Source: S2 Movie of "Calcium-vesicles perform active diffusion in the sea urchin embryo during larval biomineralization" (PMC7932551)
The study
The authors film live Lytechinus variegatus embryos at gastrula stage by lattice light-sheet microscopy. They follow calcium-bearing vesicles in 3D in skeletogenic (calcifying) and ectodermal (non-calcifying) cells, in control embryos and in embryos treated with the VEGFR inhibitor axitinib.

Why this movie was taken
It is the control example (DMSO only) at early gastrula, before the spicule forms. Green is calcein, marking calcium vesicles; it was washed out of the sea water about 2-3 h before imaging. White is FM4-64, marking cell membranes. The embryo is held in low-melting agarose. A single panel shows a 3D volume (80-120 slices, about 40 µm across) projected from a fixed viewpoint. The ectoderm is the exterior cell layer; the caption places skeletogenic cells at the bottom of the frame. The counter at upper left shows frame number (1 to 200), not time; the representative movies have 3.26-6.12 s between frames, and the exact value here is not given. No scale bar.

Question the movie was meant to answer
How do the cells and their calcium vesicles behave over time at this stage in a control embryo?

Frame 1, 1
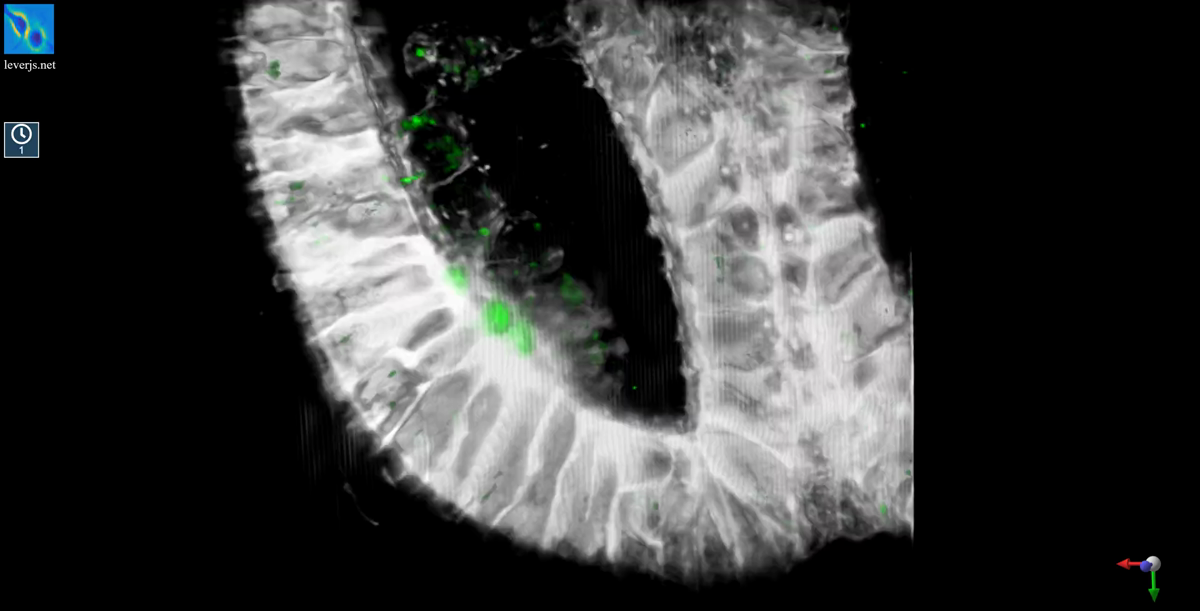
This early gastrula is preparing to build a skeleton. A columnar ectoderm encloses the fluid-filled blastocoel, its basal faces turned inward, and the thick epithelium on the far side of the cavity is probably the invaginating archenteron. Against the inner face of the ectoderm sits a chain of rounded, loosely connected cells with thin membrane processes, ending below in a crowded group. The lower group is the best candidate for skeletogenic mesenchyme, since the caption places those cells there; the cells above it may be skeletogenic too, or another mesenchyme. From other work, skeletogenic cells form a ring with two lateral clusters and fuse through their filopodia into a syncytium (PMC10994658). They take up calcium, partly by endocytosis of sea water, hold it in vesicles as amorphous carbonate and release it into the space where calcite forms (PMC5986267).

Calcein was washed out hours ago, so the label mostly reports calcium taken up earlier and retained in the cells. It is strongest in the mesenchyme: small vesicles dot the cell bodies and lie near the ectoderm's basal surface, and larger, diffuse patches lie lower along the wall, probably crowded vesicles blurred together. No rod or triradiate spicule is visible, as expected at this stage. Ectodermal cells show a few dimmer spots at this display level, so calcium vesicles are not exclusive to calcifying cells.

The movie asks how these vesicles move in each cell type, and whether skeletogenic cells, free to extend and reshape, carry them differently from cells packed in an epithelium. A single frame cannot show that motion.

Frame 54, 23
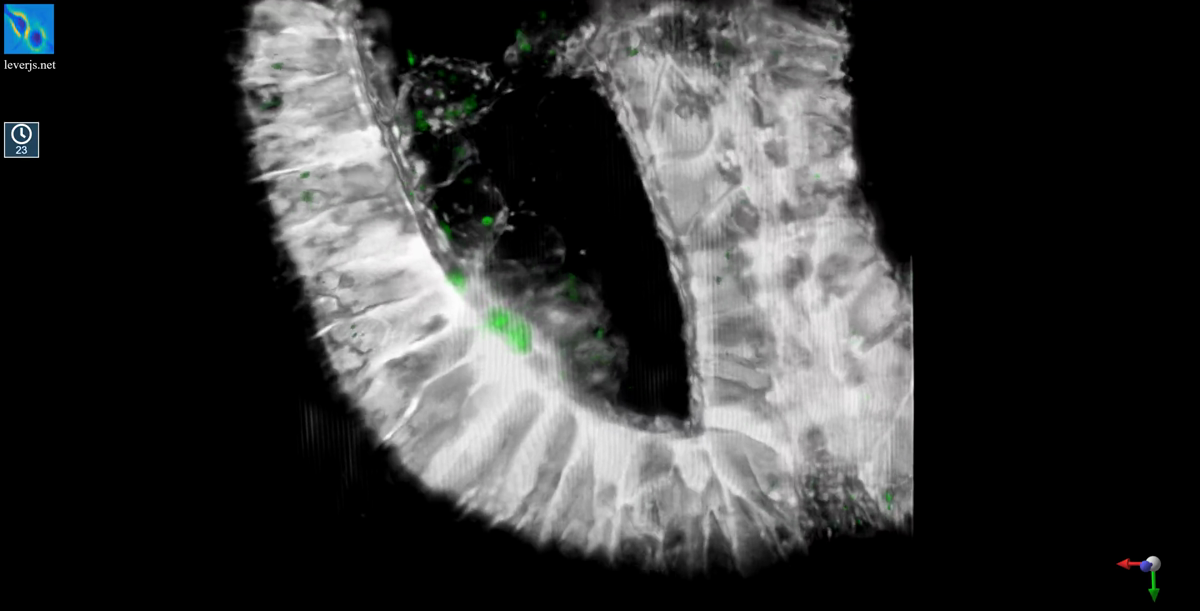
Within a minute or two, the loosely attached mesenchymal cells have pressed against one another and their calcium vesicles have moved with them, while the ectoderm keeps its columnar order. The upper cell, its folded membrane dotted with calcein, comes down along the ectoderm by about a quarter of its height. It bears on the rounded, vesicle-filled cell below, whose outline dents and shrinks toward a wedge. The upper cell also points thin processes at the archenteron, beside which another vesicle-bearing cell comes into view. The ectoderm next to these cells hardly shifts, so they are probably crawling and contracting by themselves, although some movement in depth is possible.

Not all vesicles travel far: the third cell in the chain keeps its round outline and one bright vesicle near its edge. The large calcein patches along the wall barely shift, perhaps because they are crowded stores. Calcein and the membrane dye fade slowly together, which fits bleaching better than calcium release. Ectodermal vesicles make only short moves near the apical side, and branching membrane around apical compartments becomes more visible in a few cells, which suggests endomembrane remodelling or a change of plane. No spicule has appeared.

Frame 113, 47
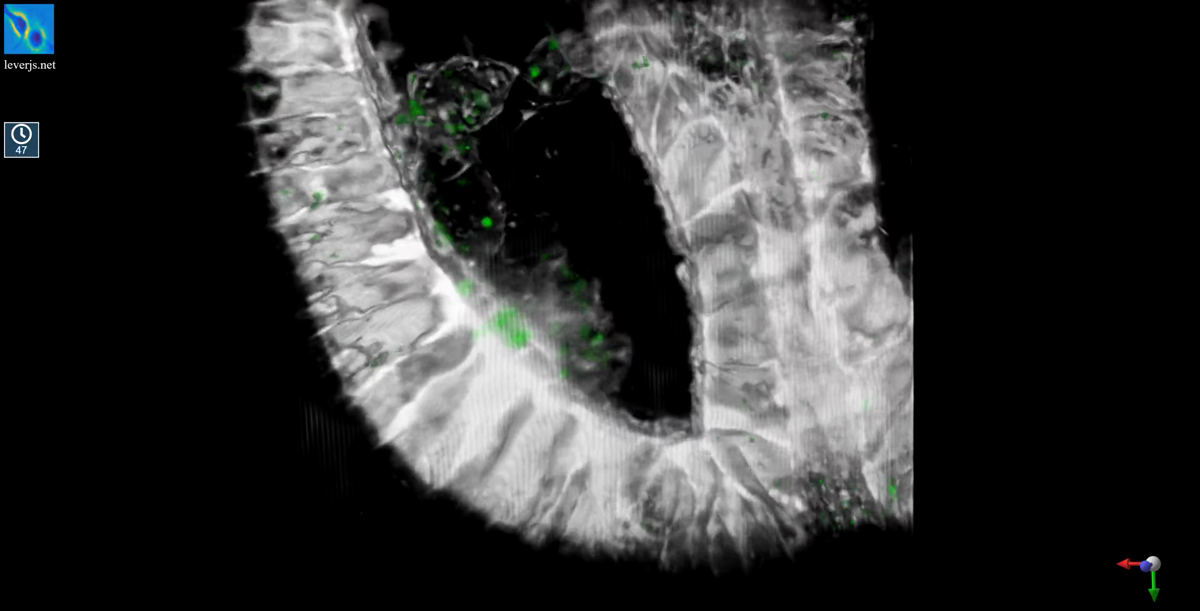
The upper mesenchymal cell links up with its neighbour beside the archenteron while the cell beneath it is squeezed, and calcium vesicles are rearranged within those changes rather than travelling in one common direction. Early on, strands of membrane bridge the upper cell and the archenteron-side cell. Later the upper cell draws into a compact, rounded outline with vesicles scattered through and around it, leaving a narrow gap between the two. The squeezed cell shows a bright fold of membrane against the ectoderm, then persists only as a small wedge. The third cell in the chain keeps a clear edge throughout and extends up toward the wedge, probably filling the space it gives up. Its bright vesicle has hardly moved, so crowding and reshaping of neighbours do not necessarily displace every vesicle.

More labelled vesicles show in the mesenchyme deeper in the cavity. With calcein washed out, this more likely reflects vesicles moving into view than new uptake.

In the thick epithelium, cell outlines change together and a bright central seam emerges, which favours slow tissue drift in depth. The seam may be the narrow archenteron lumen between two walls. Few ectodermal vesicles are bright enough to show, and no spicule is visible.

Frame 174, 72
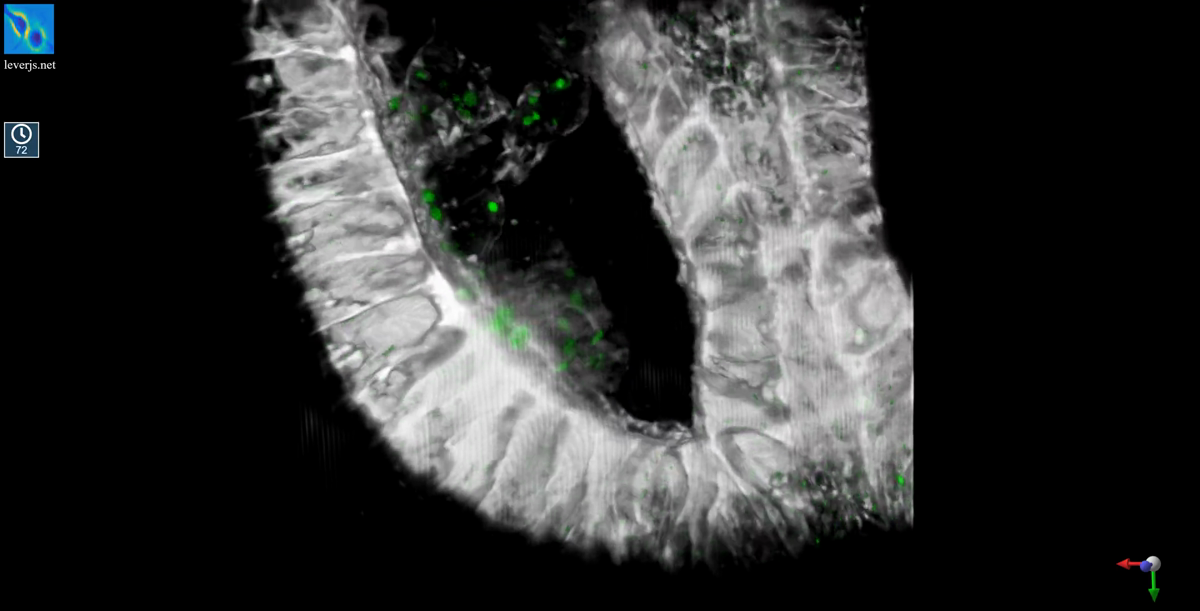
The mesenchymal cells are extending membrane toward one another, and their calcium vesicles ride within these changing shapes. From the junction of the upper cell and its neighbour nearer the archenteron, a ragged membrane sheet spreads into the blastocoel and then retracts or folds. A thin strand spans the gap, and the neighbour fills out into a rounded cell carrying several vesicles. This is probably actin-driven protrusion. In other work, skeletogenic cells fuse such processes into a shared syncytial cable (PMC10994658), but I see no vesicle cross the strand, so fusion is not shown.

In the lower cell, the bright vesicle stays at the cavity-facing edge and shifts slightly with it, while others lie along the ectoderm's basal surface. The large calcein patches hold their place. Calcein brightened and dimmed in all tissues together, so this is display or signal scaling, not calcium uptake and release. While it was bright, many ectodermal cells proved to hold small calcein spots and irregular patches, so calcium vesicles are common in the non-calcifying epithelium too.

A few ectodermal cells gain rounder, clearer outlines, through swelling, early division or tissue drift. No spicule has formed.

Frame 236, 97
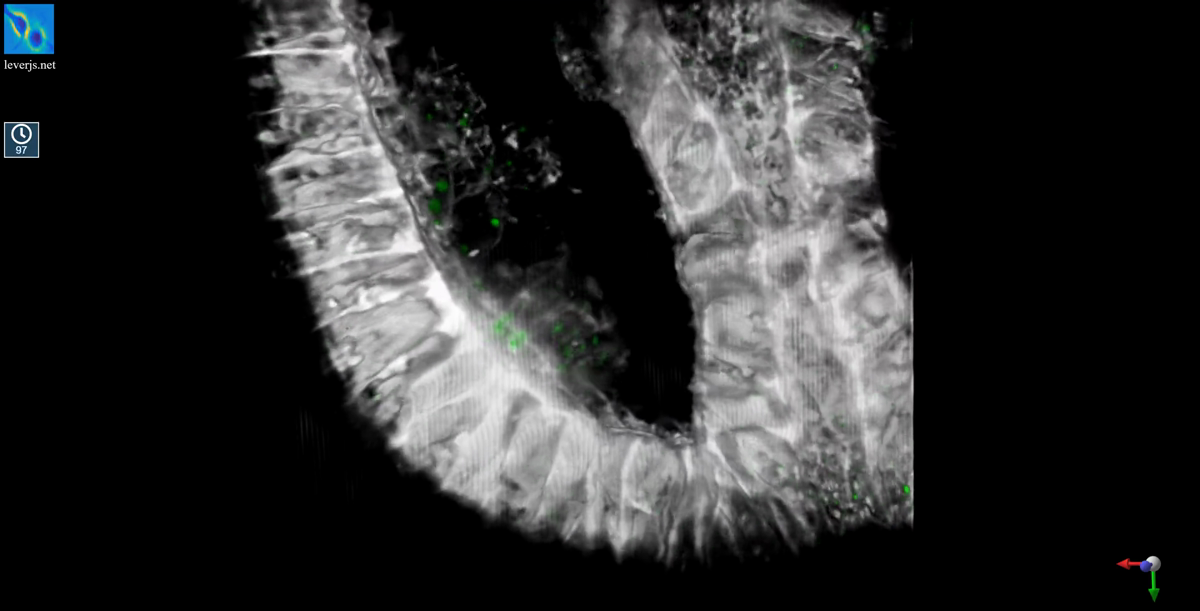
One mesenchymal cell now changes position as well as shape, and its calcium vesicles travel with it. Over roughly 1.5-2.5 minutes, the upper cell's neighbour leaves its place near the archenteron, flattens, and draws about a cell diameter down toward the lower cell. Most of this shift comes early, while a thin process reaches from the cell toward the ectoderm; membranes then meet beside the lower cell, and by the end the body is a ragged tangle of strands. Probably the process attaches and actomyosin contraction pulls the cell along. The epithelia on both sides move only a small fraction of that distance, so sideways drift of the tissue cannot account for it. Contact is visible, but neither fusion nor vesicle exchange is.

The upper cell rounds up, then becomes ragged again, so rounding is reversible. The lower cell's bright vesicle and the vesicles along the ectoderm's basal surface barely move. Thus large displacements here follow whole-cell movement. Calcein again rose and fell in all tissues together, so no calcium change is implied. The ectoderm stays columnar, and no spicule has appeared.

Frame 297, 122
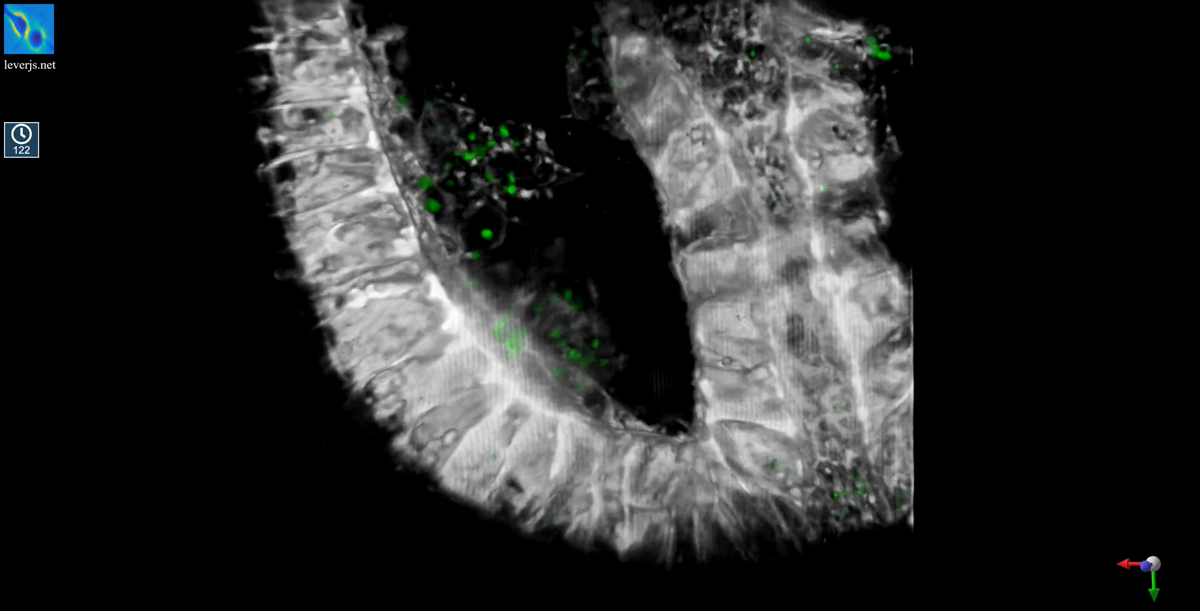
The displaced mesenchymal cell stops moving down and gathers itself, carrying its calcium vesicles into a tighter group. Over roughly 1.5-2.5 minutes, its sprawling strands first thin out, then draw together quickly beside the upper cell into a compact, membrane-rich cluster that holds for the rest of the interval, ending with a short spike toward the archenteron. Probably its protrusions retract through actomyosin contraction and a new one starts, though some strands may have left the imaged volume.

The lower cell regains a rounded outline, and its bright vesicle stays inside with only a small shift. Beside the ectoderm, two large vesicles briefly blend into one elongated body, then appear separate again, so close passage or overlap is likelier than fusion.

Ectodermal cells stay in place, but rounded membrane compartments become clearer at several apical ends, perhaps endocytic vacuoles or surface folds. Calcein brightened briefly in every tissue, again scaling rather than a calcium pulse. No spicule has formed.

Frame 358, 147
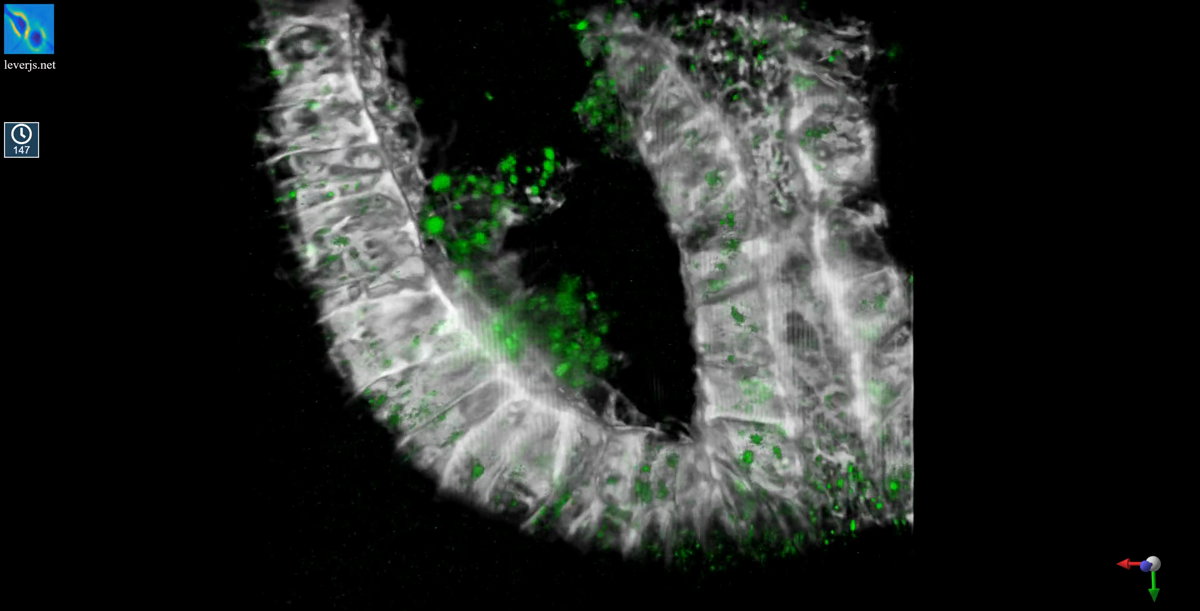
The mesenchymal cluster beside the ectoderm rearranges as its upper cell gives up its place. Over roughly 1.5-2.5 minutes, the upper cell collapses from above by nearly its own height, until little more than a row of calcium vesicles marks it along the top of the lower cell. It may spread thin, slip out of the imaged depth or merge with the lower cell; the movie does not separate these. The lower cell loses its rounded outline, a ragged membrane sheet spreads into the cavity below the cluster, and then the lower cell reappears around a pale central body, probably its nucleus, ringed by vesicles. On the archenteron side, the cell that had gathered there rounds up into a distinct, vesicle-rich body, with vesicles lined up on the side facing the archenteron. The two large vesicles near the ectoderm overlap again, then separate, further evidence against lasting fusion.

Calcein brightens abruptly in every tissue, along with background specks outside the embryo, then partly dims and recovers, so scaling explains it better than a calcium surge. The brighter display again reveals more of the stores: mesenchymal cells are crowded with vesicles, as is a group beside the archenteron, while many ectodermal cells hold small spots and irregular patches. The columnar ectoderm keeps its order, and no spicule has formed.

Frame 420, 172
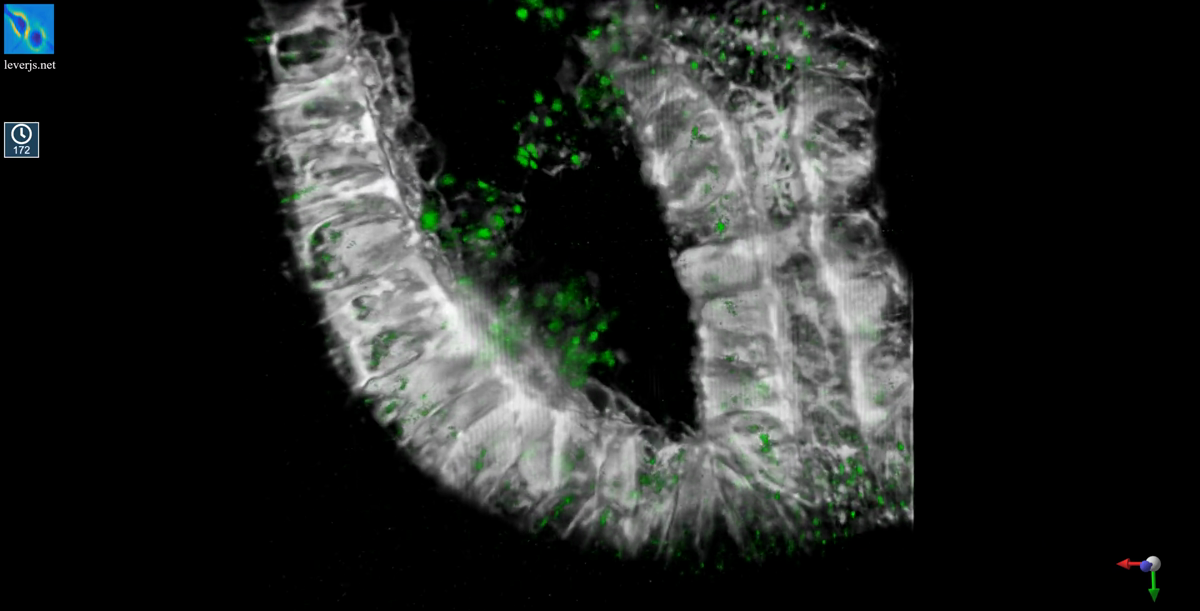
A mesenchymal cell pulls away from the cluster toward the archenteron, carrying its calcium vesicles. The rounded, vesicle-filled cell first extends a thin membrane process that meets the archenteron wall. The body then stretches between the wall and the cluster, and most of the displacement follows quickly, within about half a minute. The body moves only a little over half its diameter, but its rear lets go. By the end it sits rounded beside the archenteron-side group, with a clear gap from the cluster it left. That order fits a protrusion that attaches, then actomyosin contraction and release of the rear, though tension itself is not visible. It is most likely the cell that came down earlier, since the archenteron-side part of the cluster can be followed between the two moves, and it ends close to where it started before that descent. Its contact with the cluster was therefore not lasting fusion.

The cell left beside the ectoderm keeps its large basal vesicles, while the upper of these shrinks or dims. The lower group stays in place. Its vesicles dim and recover along with calcein elsewhere, again scaling. Ectodermal vesicles stay within their columnar cells, some around apical compartments, and no spicule has formed.

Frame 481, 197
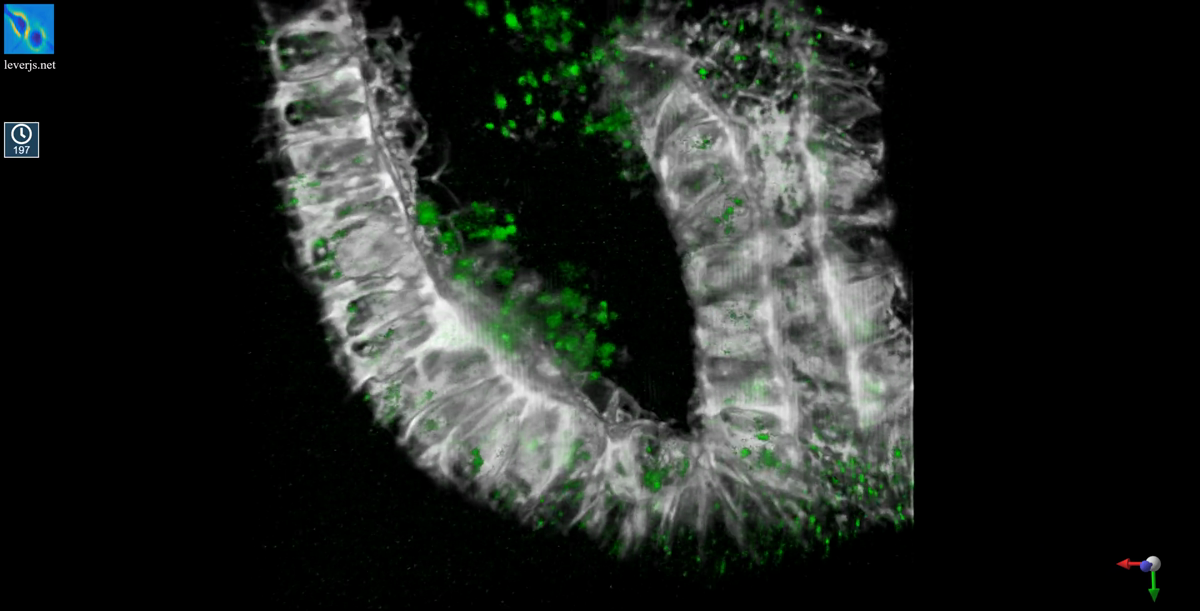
The mesenchymal cells keep their positions but draw in or loosen, and their calcium vesicles regroup accordingly. Beside the ectoderm, the vesicle-rich cell gathers its scattered vesicles into a short band pointing into the cavity. The lower of its two large basal vesicles stays put, while the upper one vanishes within the first half minute or so, by moving out of the imaged depth, emptying or breaking up. Labelled vesicles then fill much of the gap to the lower group, probably as neighbouring cells come together, though overlap in depth could look the same. Just above, a rounded membrane profile stays against the ectoderm, and a branched process grows clearer at its lower end. One thin strand from it reaches down toward the vesicle-rich cell, probably a filopodium.

The cell that moved across stays near the archenteron, where it loses its compact outline and its vesicles spread out among neighbouring ones. Archenteron cell outlines also shift, by reshaping or tissue drift. Calcein again dims and recovers everywhere, which fits scaling.

Ectodermal vesicles remain confined to their columnar cells. Across this movie, the largest vesicle displacements accompany mesenchymal shape change and migration, with no consistent shared direction and no spicule yet.

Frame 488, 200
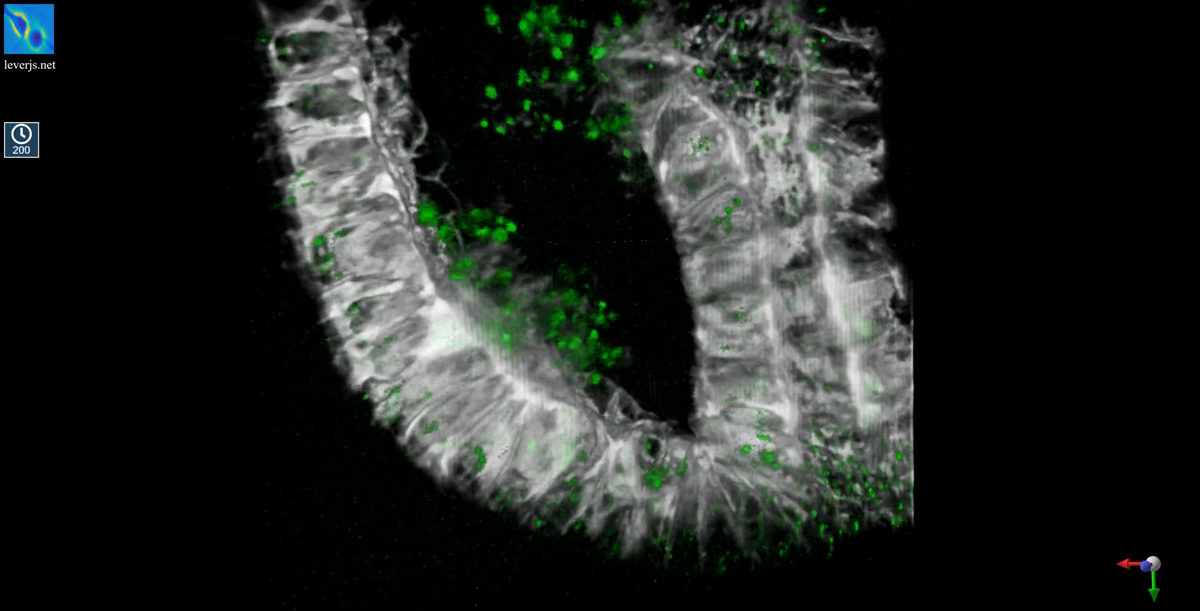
Over these last three time points, probably 10-20 seconds, the mesenchymal cells hold their arrangement and their calcium vesicles only jostle. The band of vesicles beside the ectoderm, the large basal vesicle and the lower group all stay in place, and the vesicles near the archenteron shift by about their own width. The branched process above the band persists, with one thin strand reaching down to the vesicle-rich cell. It is probably a filopodium, though the strand may only overlap that cell in depth. This much change is ordinary for so short a step in this movie, so it does not show that the cells have paused; their larger rearrangements build up over tens of seconds to minutes.

In the ectoderm, dark, rounded apical compartments shrink or vanish in two separate cells, while one becomes clearer near the archenteron base. Vacuoles could be emptying or filling, but slight tissue drift through the imaged volume fits changes in several cells at once. Ectodermal vesicles stay within their cells, and the movie ends with no spicule visible.

